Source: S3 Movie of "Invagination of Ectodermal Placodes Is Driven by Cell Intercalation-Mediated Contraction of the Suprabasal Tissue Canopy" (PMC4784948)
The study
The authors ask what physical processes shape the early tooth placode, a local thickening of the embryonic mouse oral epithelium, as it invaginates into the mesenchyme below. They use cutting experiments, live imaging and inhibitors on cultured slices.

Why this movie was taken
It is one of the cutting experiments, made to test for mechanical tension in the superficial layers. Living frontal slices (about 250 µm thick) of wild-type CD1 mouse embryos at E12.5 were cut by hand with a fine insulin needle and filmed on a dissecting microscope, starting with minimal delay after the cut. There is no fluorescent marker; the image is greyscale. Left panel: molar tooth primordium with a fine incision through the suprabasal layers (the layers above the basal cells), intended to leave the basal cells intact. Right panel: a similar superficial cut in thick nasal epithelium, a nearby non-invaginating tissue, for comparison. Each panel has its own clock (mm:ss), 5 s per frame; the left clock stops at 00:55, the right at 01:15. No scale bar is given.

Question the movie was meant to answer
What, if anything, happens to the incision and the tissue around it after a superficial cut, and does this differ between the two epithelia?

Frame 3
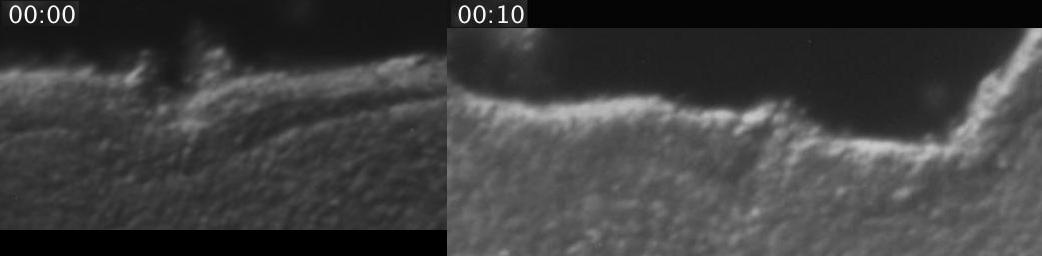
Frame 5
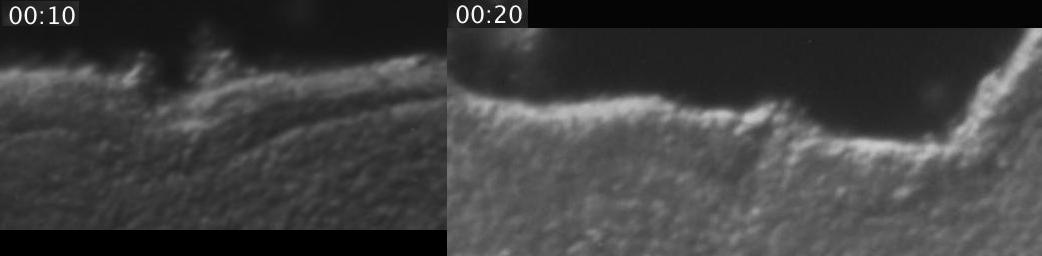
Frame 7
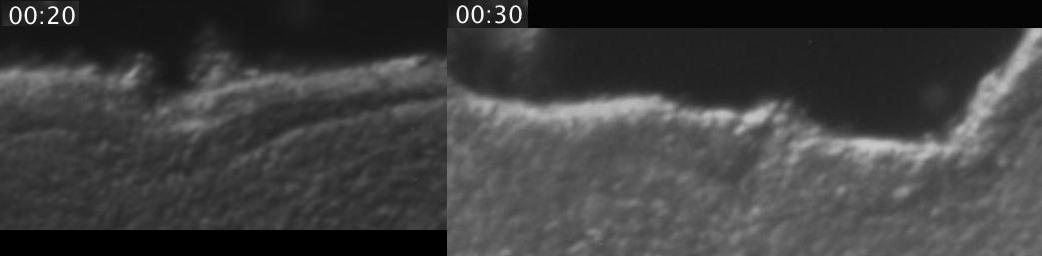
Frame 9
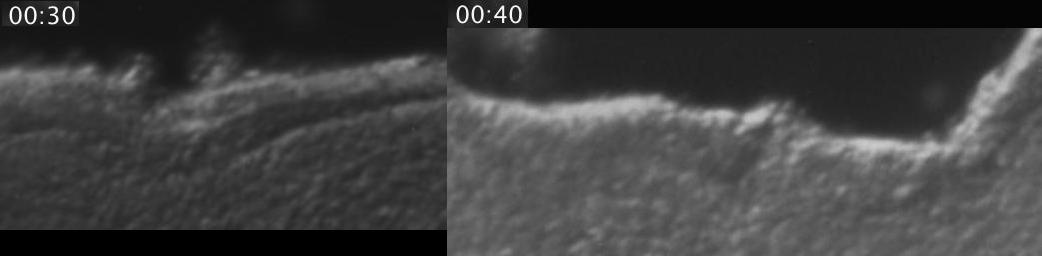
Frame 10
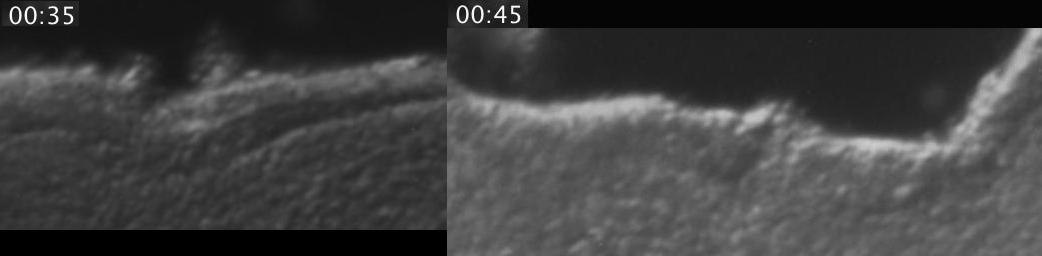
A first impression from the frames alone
The superficial molar layer springs open on both sides with a slowing recoil. Seen: the severed sides move in opposite directions from the first moving frame. About half of the total widening (roughly a third of the starting notch width) comes by 00:10 and most of it by 00:30; little follows to 00:55. Intact surface next to the cut moves too, and surface far away hardly moves. Known: tensed layers recoil fast and then slow when cut. Inference: suprabasal cells carried in-plane tension across the placode. The fading takes tens of seconds, which suggests strong damping by the uncut cells below. The opening phase before filming is missing, so the true recoil is larger than recorded.

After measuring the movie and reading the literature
Cut tooth placode springs open, then slows
In the one filmed tooth bud slice whose upper layers were nicked, the two sides pulled apart within a minute, quickly at first and then more slowly; the study already reports this opening as a sign of tension, and the movie adds little beyond its time course.

What cannot be tested comes first. The movie has one molar cut and one nasal cut, starts after cutting, and shows neither the depth of the incision nor any inhibitor. It can show how the tissue moved, not why.

The motion the first reader described is real. The molar record is twelve moving frames between holds. Tissue on both sides moves away from the incision: 9 of 10 left and 16 of 16 right surface patches, against 0 of 16 and 3 of 12 in the nasal panel over the same 55 s. It is lopsided, with medians of 1.0 px on the left and 3.9 px on the right. The lip clumps separate by 14 px, 40% of it by 10 s and 77% by 30 s. Dense tracking gives the same shape, with a descriptive time constant of 18-24 s depending on the region, and the tissue is still creeping at the end. Loose debris cannot be the whole story, because intact surface moves too, and 6.6 px of opposed motion survives removal of the deep tissue's movement. An artificial opening imposed on the nasal panel was detected, so its failure to open is informative.

Two points went against the account. Deep tissue well to the right moves about 3 px, so motion is not confined to the superficial layer or to the neighbourhood of the cut. Deep tissue on the left barely moves (10 of 15 outward, median -0.3 px), so I withdraw an earlier idea that the whole base hinges open at once; one-sided drift would do. Edge-based notch width also depended on height.

Release of in-plane tension followed by viscoelastic relaxation is the best explanation. Most of its support is in the paper: four tooth against two nasal cuts, and reduced bending after lateral cuts with cytochalasin, blebbistatin or EGTA or after a prior suprabasal cut. Those inhibitor tests are on lateral cuts, not this one. Springing back from needle displacement remains possible. Damping by basal cells is untested.

The paper already reports the result as 'bidirectional recoil' in under a minute, shows this movie in Fig 1M,N and plots the widening in Fig 1R. It measured only start and end. The nearest other work, on later molar papilla, already describes fast then slow recoil. What is left is a time course from one slice: ordinary and expected.

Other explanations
1) Drift, zoom or whole-slice motion: not the main cause. The deep field fits 1.12% dilation and 0.03 deg rotation; subtracting it leaves 6.6 px of opposed surface motion. It could explain the deep part; 3% as the main cause.
2) Loose debris only: rejected; intact surface and mid-depth patches (9/10 left, 16/16 right) move outward; 2%.
3) Tissue displaced by the needle springing back rather than endogenous tension: not excluded by the movie; nasal cuts argue against it, but are few and differ in geometry; 12%.
4) Incision deeper than the suprabasal layers in this slice: cannot be read here; fixed slices in S2 Fig show an intact basal palisade in other samples. About 20%; changes the layer, not the opening.
5) Active contraction triggered by wounding: no delay or acceleration at 5-s resolution; 3%.

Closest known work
Nearest: PMC4784948 (source, opened): same movie, same two-sided recoil and tension inference; start and end widths only. What is left is a descriptive time course from one slice.
Next: PMC12079774 (passages opened): later-stage molar slices, papilla mesenchyme cut, n=6, immediate outward springing then further opening over 60 min, called viscoelastic relaxation. Same cut-and-recoil logic; different tissue, stage and time scale.
PMC11192418 (passages opened): epithelial myosin II loss rounds suprabasal nuclei in the incisor; no recoil test in passages returned.
PMC7217937 (passages opened): summarises canopy contraction; no recoil hit.
PMC4760321 (passages opened): nuclear shape as tension proxy; no recoil hit.
PMC3011006 (passages opened): Xenopus tissue creep follows a power law, so a single tau is descriptive only.
PMC10366990 (abstract only): Drosophila recoil protocol.

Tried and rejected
Notch-edge thresholding outside y=76-82: unreliable, one band even narrowed (x0.64). Template at x=260: false lock between frames 9 and 11. Early two-sided deep spreading: dense flow suggested 3 px, a step at x=210 fitting better than a linear zoom (SSE 22.5 versus 44.0, one more parameter), but patch tracking shows it mostly on the right, so the hinge reading of my first draft is withdrawn. S2 right as a replicate: filmed after an added cut and closing. Micrometre conversion: Fig 1M labels and bar disagree by about 1.6-fold. Literature searches found no paper with the same kinetics.

